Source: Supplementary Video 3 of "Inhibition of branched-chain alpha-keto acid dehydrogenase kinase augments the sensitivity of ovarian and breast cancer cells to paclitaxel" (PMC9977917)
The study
The authors block BCKDK, a mitochondrial kinase that restrains the breakdown of branched-chain amino acids, with siRNA or chemical inhibitors (CMVA, DCBC), and test how cultured cancer cells respond to paclitaxel, a drug that disrupts the mitotic spindle.

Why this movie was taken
It is one of a set giving examples of single-cell behaviour under the drugs. It shows MCF-7 breast cancer cells in a 96-well plate, treated with DCBC (100 µM) and paclitaxel (9.5 nM). Per the methods, DCBC was given 48 h before paclitaxel, and imaging then ran for up to 24 h. MCF-7 cells were chosen partly because they are flat in interphase, so shape changes are easy to see. No fluorescent marker is described; the image is greyscale, single panel. Images were taken every 17 min; the supplement states 1 s of video is 8.5 min. The file has about 37 distinct images; the exact period covered is unsure. No clock or scale bar is visible in the supplied frames.

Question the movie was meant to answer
How do individual MCF-7 cells exposed to both drugs change shape over time, and what becomes of each cell?

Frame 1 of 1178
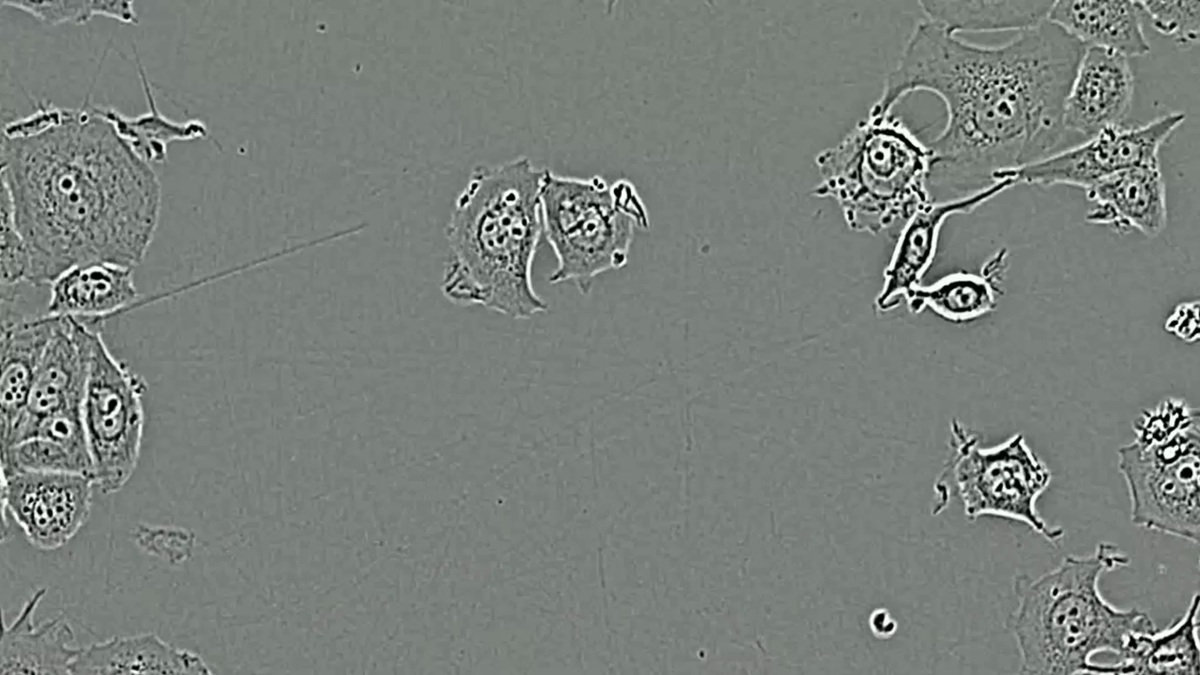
MCF-7 cells are epithelial breast cancer cells that lie flat through interphase, held down by adhesions and joined to neighbours in islands. To divide, they normally loosen these adhesions, round up, build a microtubule spindle, then split and respread. Paclitaxel stabilises microtubules. At nanomolar doses in other breast cancer cells it produces multipolar spindles, often without arrest (PMC10602348), so a rounded cell may divide, divide abnormally, stall, slip back to interphase undivided, or die. DCBC inhibits BCKDK, which should lift the brake on branched-chain amino acid breakdown in mitochondria. The movie asks which fate each cell meets under both drugs.

At the start, nearly all the cells are in interphase: they are spread, with nucleoli visible inside intact nuclei, and none is clearly rounded for mitosis. The population is sparse and uneven. Some cells are broad and thin, perhaps polyploid or just well spread, while others are spindle-shaped or drawn in to spiky margins, and several carry dense granules or vacuoles around the nucleus. One beaded cell shows a nucleated inner outline within a thin outer sheet, so two cells may overlap there. The knobbly cluster at the right edge lies on a flat, nucleated cell and may be its thick ruffles rather than dead remains; the small round body is probably debris. Two days in DCBC may explain some of this stress and low density, but one frame without an untreated control cannot show that.

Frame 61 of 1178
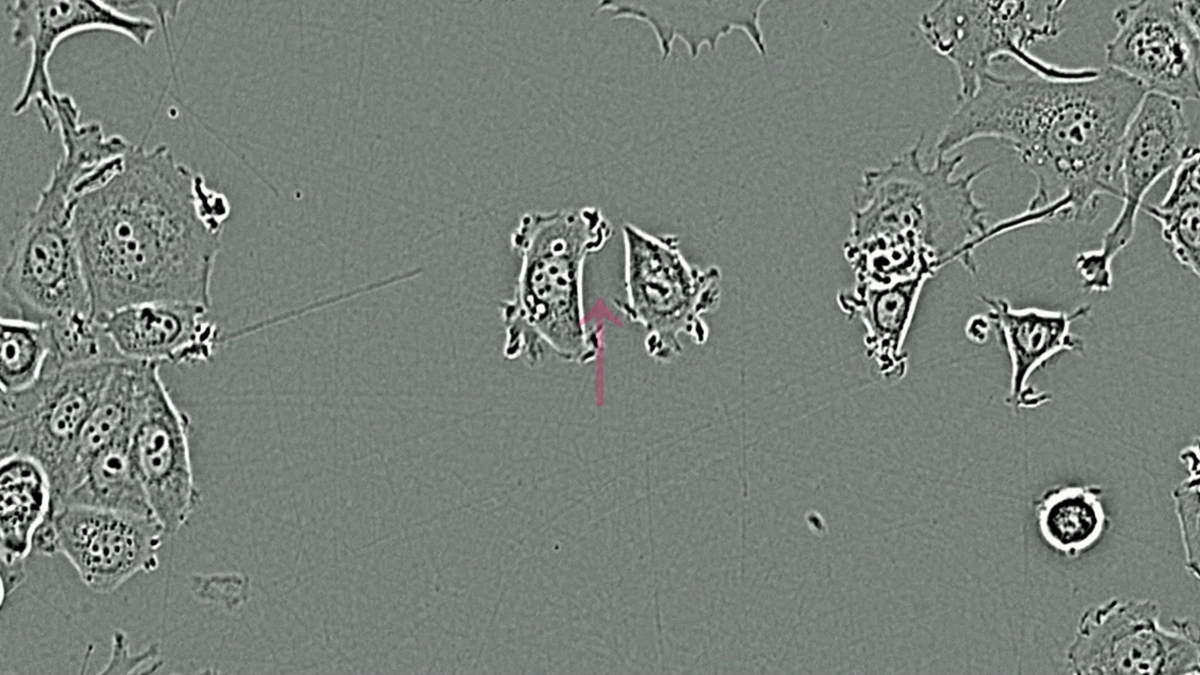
The two arrowed cells have let go of each other but remain in interphase: nucleoli are still visible in both, so neither has entered mitosis. The facing edges have drawn back into smooth, taut margins while the cell bodies barely moved, so the gap comes mainly from retraction, probably actomyosin tension overcoming the cell-cell and substrate adhesions at that side. Their other margins now carry thick, knobbly folds, probably ruffles or retracting lamella.

Nearby, the spiky, drawn-in cell has most likely become the compact, bright-rimmed sphere at its former place. It could be entering mitosis or losing adhesion under stress; chromosomes cannot be resolved, so its later fate must decide. In the cluster above it, the beaded cell has drawn into a compact, granular body at the rim of a thin, flat neighbour now seen clearly beside it, and the elongated cells have rearranged their contacts.

One 17-minute imaging interval separates this image from the first, so retraction and rounding were both complete within that time. The stage also shifted the whole field, so I rely on shape rather than position here. Nothing in this step can be assigned to either drug.

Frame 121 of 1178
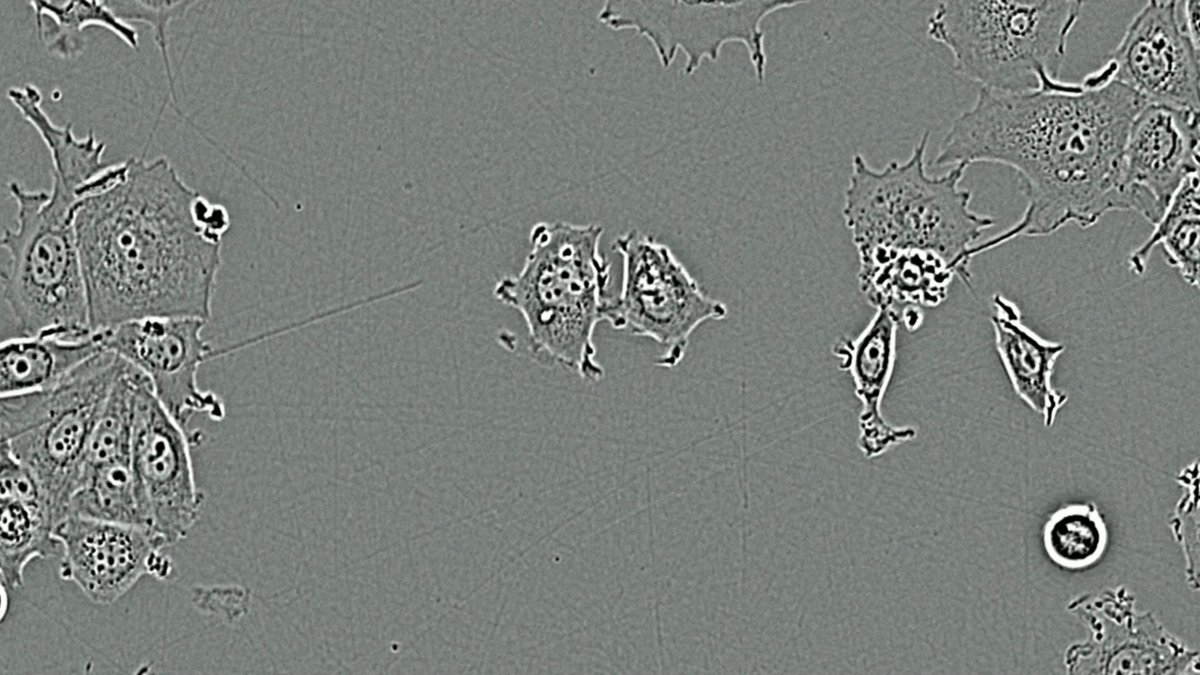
The arrowed cells are rejoining, so their separation was a passing loss of contact rather than the start of detachment or death. Each has flattened again and sharpened its thick folds into pointed protrusions; the left cell has sent one across the gap to touch its neighbour. Actin polymerisation and new adhesions probably drive this, followed by cell-cell adhesion where membranes meet. Nucleoli remain visible, so both are still in interphase.

Other interphase cells keep crawling: the cell below the beaded cluster has stretched away behind a broad foot, the triangular cell has turned spindle-shaped, and the tailed cell beside the large spread one has withdrawn its process. At the left edge, a bright-rimmed, granule-filled cell, partly out of view, seems to have flattened and shows a nucleolated nucleus beside a dark-ringed round body. The drugs have therefore not stopped protrusion and retraction.

The sphere stays rounded, with a smoother rim and fewer edge remnants. That fits mitotic rounding but also loss of adhesion, since chromosomes remain unresolved. The beaded cluster now rings a central body, perhaps a blebbing, dying cell or a heavily vacuolated living one.

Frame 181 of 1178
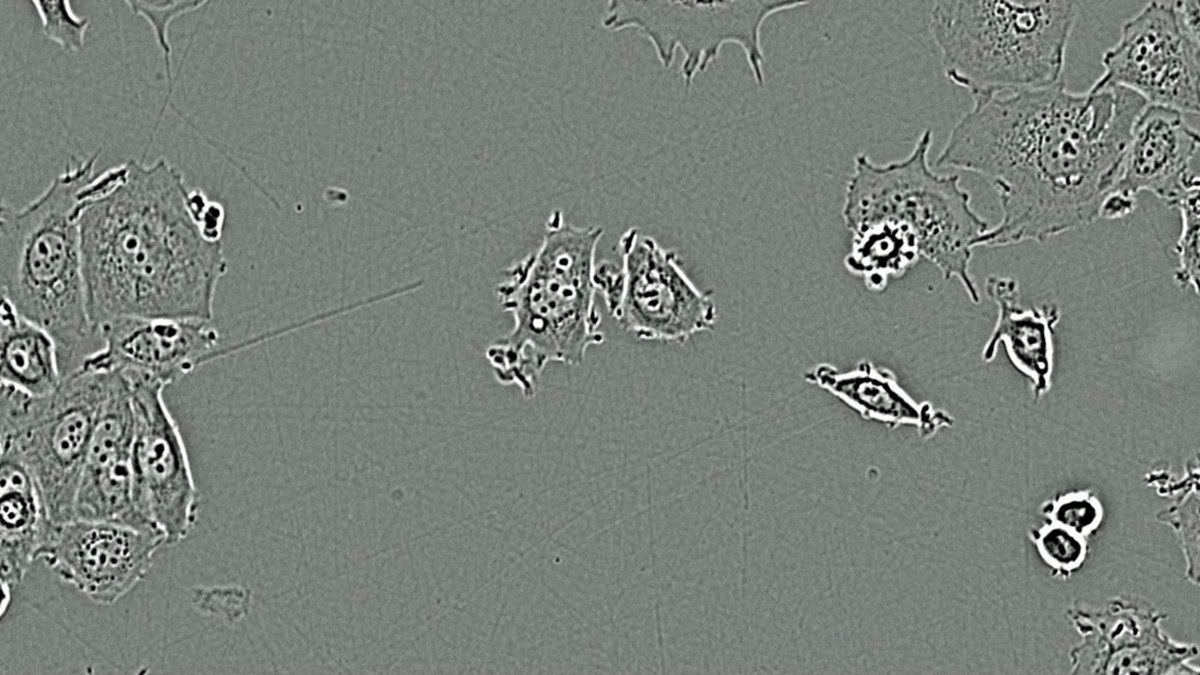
The rounded cell has divided, settling its identity: it was in mitosis, not simply losing adhesion. Two compact bodies of similar size now sit pressed together in its place, so an actomyosin ring has almost certainly pinched it in two. It was round in the two images before this, so rounding to division took roughly 34 min (17 to 51 min). Untreated MCF-7 cells average about 35 min (PMC6274318), so paclitaxel has not held this cell up, though equal halves do not prove equal chromosome segregation, which can be faulty at nanomolar doses. The daughters remain rounded with small blebs, common around cytokinesis; respreading or continued blebbing will show whether they survive.

The beaded cell has shrunk to a tighter ring, favouring retraction or dying over a living vacuolated cell. The elongated cell that lay below it has broken away, turned and crawled off to become a lone cell, while the spindle-shaped cell has stayed behind and put out a process. The arrowed pair stay in interphase; the right cell has pulled in its lower processes but keeps a lobe toward its partner.

Shape changes this large recur at each 17-minute step, so they reflect the ordinary pace of these motile cells.

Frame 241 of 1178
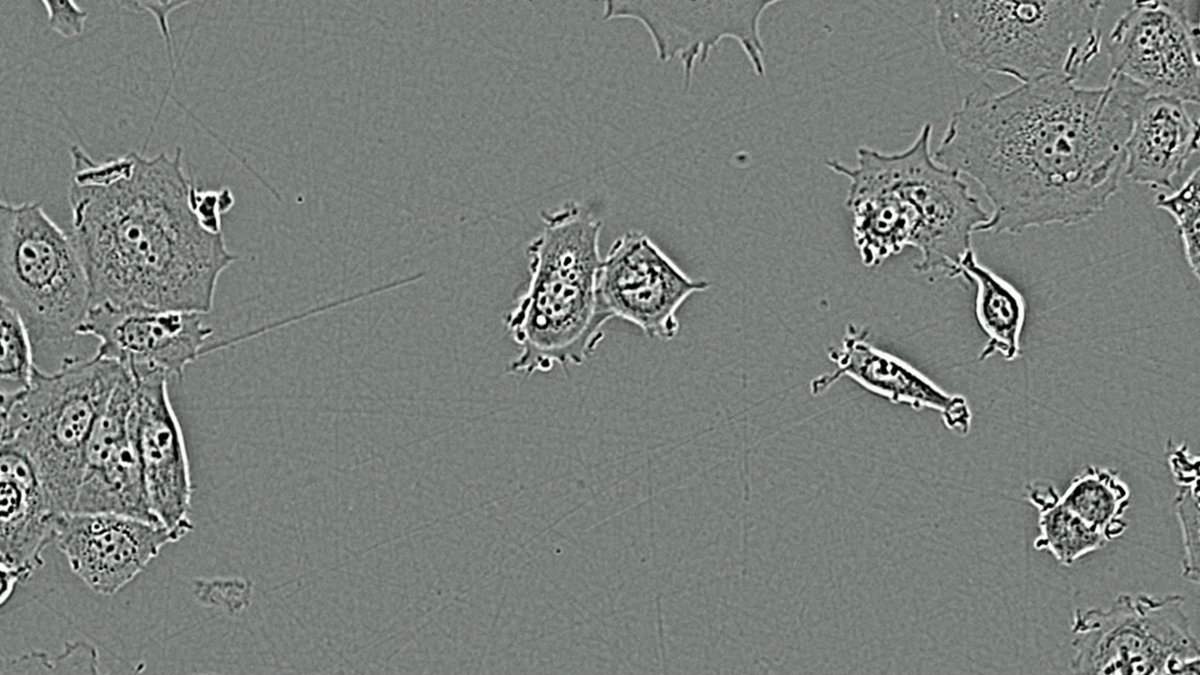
The two daughters are respreading and entering interphase, so this cell has got through division alive under both drugs so far. Their rounded, bright-rimmed bodies have become broader and flatter as actin-driven protrusion and new adhesions presumably pull them back onto the substrate. Curled folds around their margins look more like ruffles than the blebbing of dying cells. A boundary still separates the pair, so the furrow has held, though a midbody bridge could still link them. Their nuclei are too unclear to show whether chromosomes were shared evenly.

The beaded cell has also lost much of its bright rim and flattened against its neighbour. That weakens my reading that it was dying: partial retraction followed by respreading fits better, although its vacuoles or granules persist.

The spindle-shaped cell has rounded its middle and touched that neighbour with a narrow process, while the lone cell has stretched further out. The arrowed pair have rebuilt a longer contact, and the right cell has extended a point on its free side; both stay in interphase.

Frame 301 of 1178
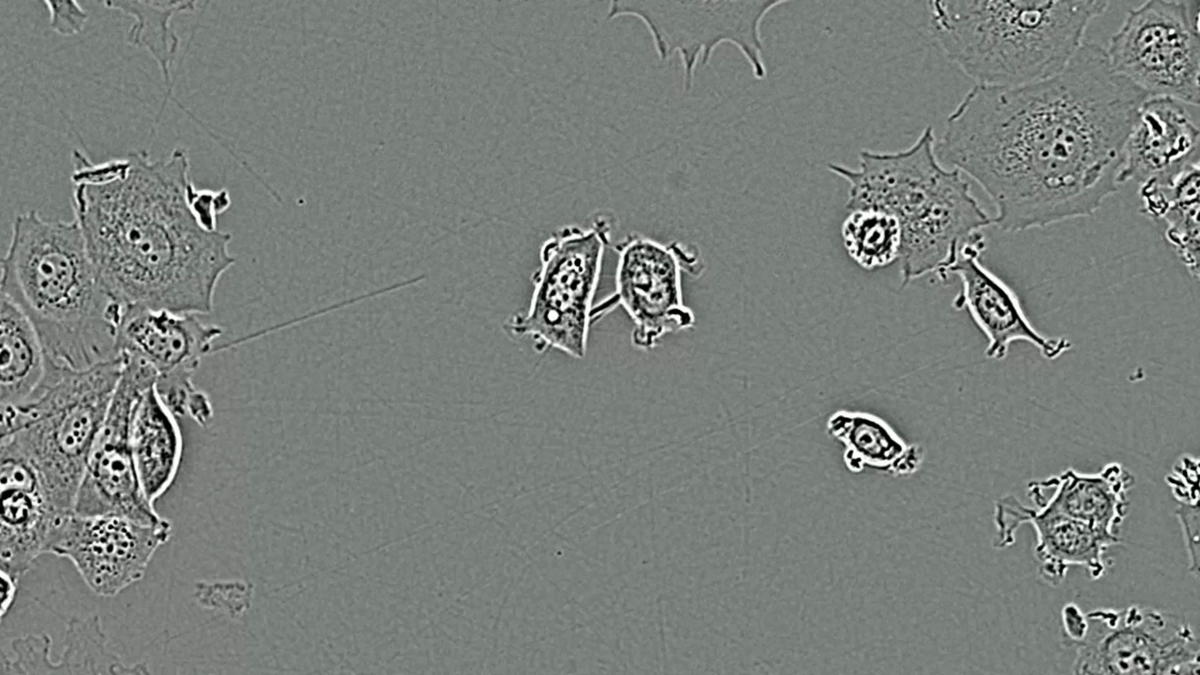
The two daughters have completed the return to interphase: each nucleus has re-formed as a rounded body with several nucleolus-like spots, and both are similar in size, so no gross missegregation or micronuclei are evident, though small errors would escape this view. They have flattened together and pushed out a fan-shaped protrusion. The boundary that was clear between them has shrunk to a faint, partial line. Either their membranes now lie flush in a thin cell-cell contact, or the furrow is regressing and they are merging into one binucleate cell; only later separation or shared movement will tell, so my statement that the furrow held is now provisional.

At the edge of the left island, another cell is probably entering mitosis: it has drawn into a bright-rimmed lens, and the nucleoli it showed before have given way to mottled contents, as when chromosomes condense.

The arrowed pair have contracted apart again, joined by a thin strand. The beaded cell has rounded up once more, so its flattening was not lasting recovery; stress or early death is possible again. The lone elongated cell has pulled in both ends, while the spindle-shaped one has extended a long process. These last cells keep interphase nuclei, so theirs is contractility, not mitosis.

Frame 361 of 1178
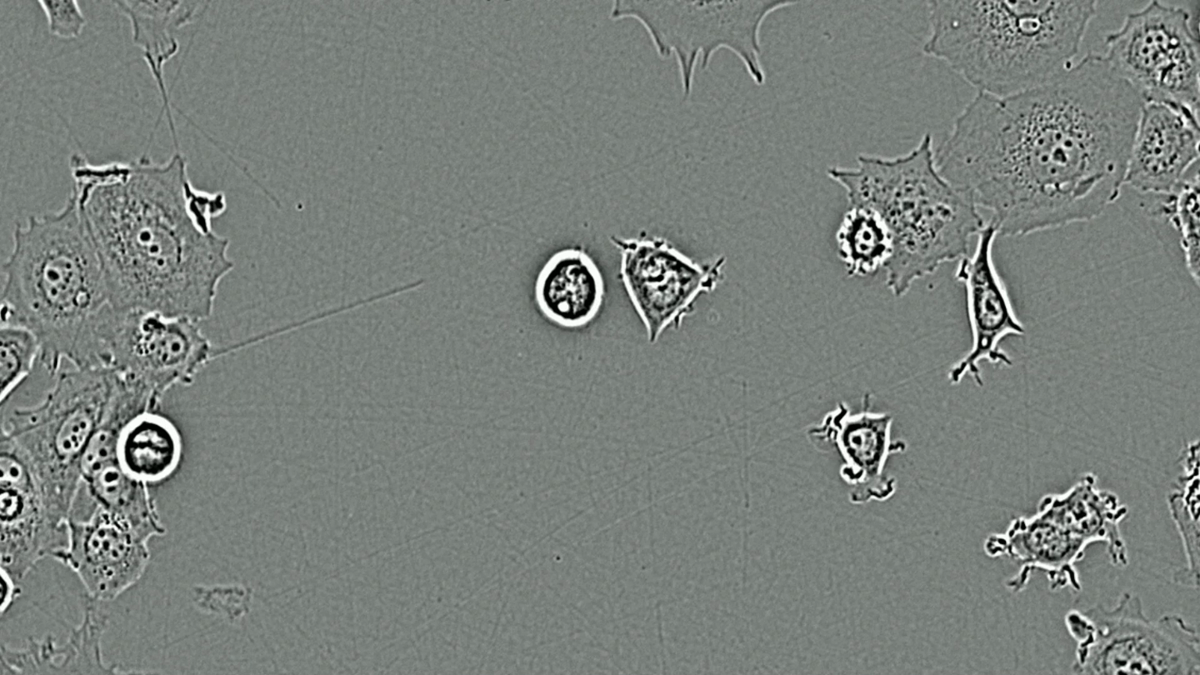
Two cells have rounded up for mitosis since the last image, so cells are still leaving G2 under both drugs. The left cell of the arrowed pair is now a smooth sphere, recognisable by the bright vacuole it kept. It has withdrawn its protrusions and the strand to its partner, and its nuclear outline and nucleoli can no longer be made out. Cortical actomyosin tension and loss of adhesion probably drive this. Its smooth, unblebbed surface favours mitosis over death, but no chromosome plate is clear.

The lens-shaped cell at the edge of the left island has also become a sphere, and a dark band spans its middle. This is probably a metaphase plate, meaning its spindle can gather most chromosomes despite paclitaxel; whether it then stalls is the next test.

The right partner stays attached and angular, most likely in interphase. The lone elongated cell has put out protrusions again. The earlier daughters share one outline with no clear boundary, leaving fusion possible but unproven.

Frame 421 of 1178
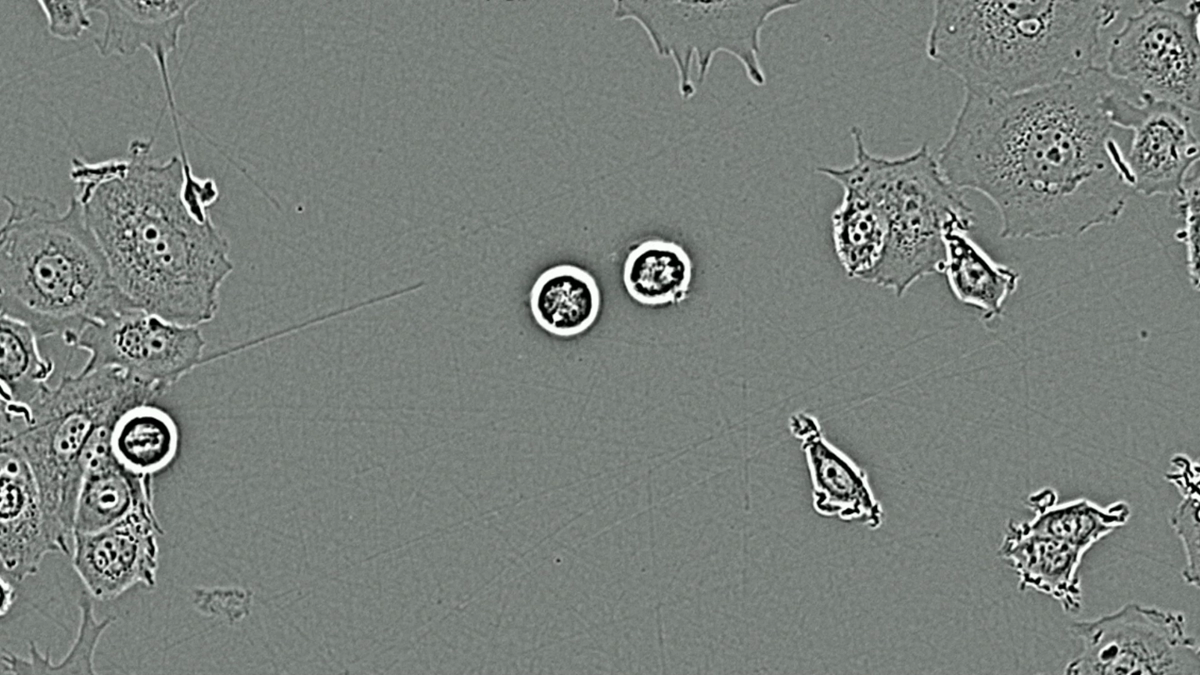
The right cell of the arrowed pair has now followed its partner into rounding, withdrawing its angular corners into a bright-rimmed sphere with only a small retraction remnant on one side. Its nuclear outline is no longer distinct, so mitotic entry is likely, and the tension I read as interphase contraction may have been the start of it. The near-synchrony suggests sister cells from one earlier division, though that is a guess. The left partner is still a smooth, unblebbed sphere with scattered granular contents and no visible plate: prometaphase, misaligned chromosomes or a plate seen face-on would all fit.

The sphere in the left island keeps its central bands but has no furrow. It could be in metaphase or early anaphase; arrest cannot be claimed yet.

The beaded cell has flattened again with a clear, nucleolated nucleus, so its rounding looks reversible rather than early death. The earlier daughters again show a boundary between two bodies, which weakens the fusion reading.

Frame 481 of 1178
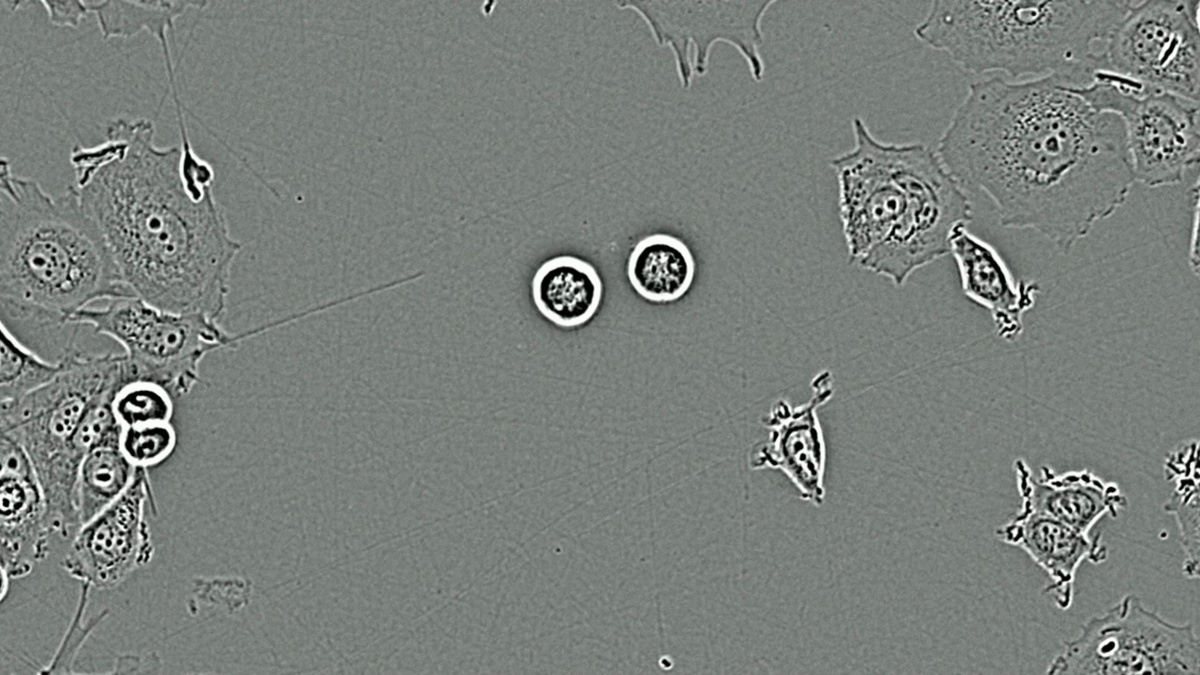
The lens-shaped cell that rounded in the left island has divided, so its spindle checkpoint was satisfied despite both drugs. Two similar-sized bodies are now joined at a tight waist, and the furrow lies in the plane of the former central band. That geometry supports the band having been a metaphase plate, with the spindle pulling chromosomes to either side before actomyosin constricted the equator. Dark material in each half is probably segregated chromatin, but equal sharing cannot be judged. It was round for about 34 min (17 to 51 min), close to the 35 min average of untreated MCF-7 cells (PMC6274318).

The left arrowed cell was first seen round in the same image as that cell, yet has no plate or furrow, only scattered clumps. A few unattached chromosomes could be keeping it in prometaphase, but at 34 to 51 min after rounding it is at most slightly late, so this is no evidence of arrest. Its partner has shed its edge remnant and is now equally smooth; neither blebs.

The earlier daughters show two nucleated bodies with a waist between them, further weakening fusion. The beaded cell has flattened so far onto its flat neighbour that both nuclei crowd within one outline. The lone elongated cell has shortened and pushed out new side protrusions, still in interphase.

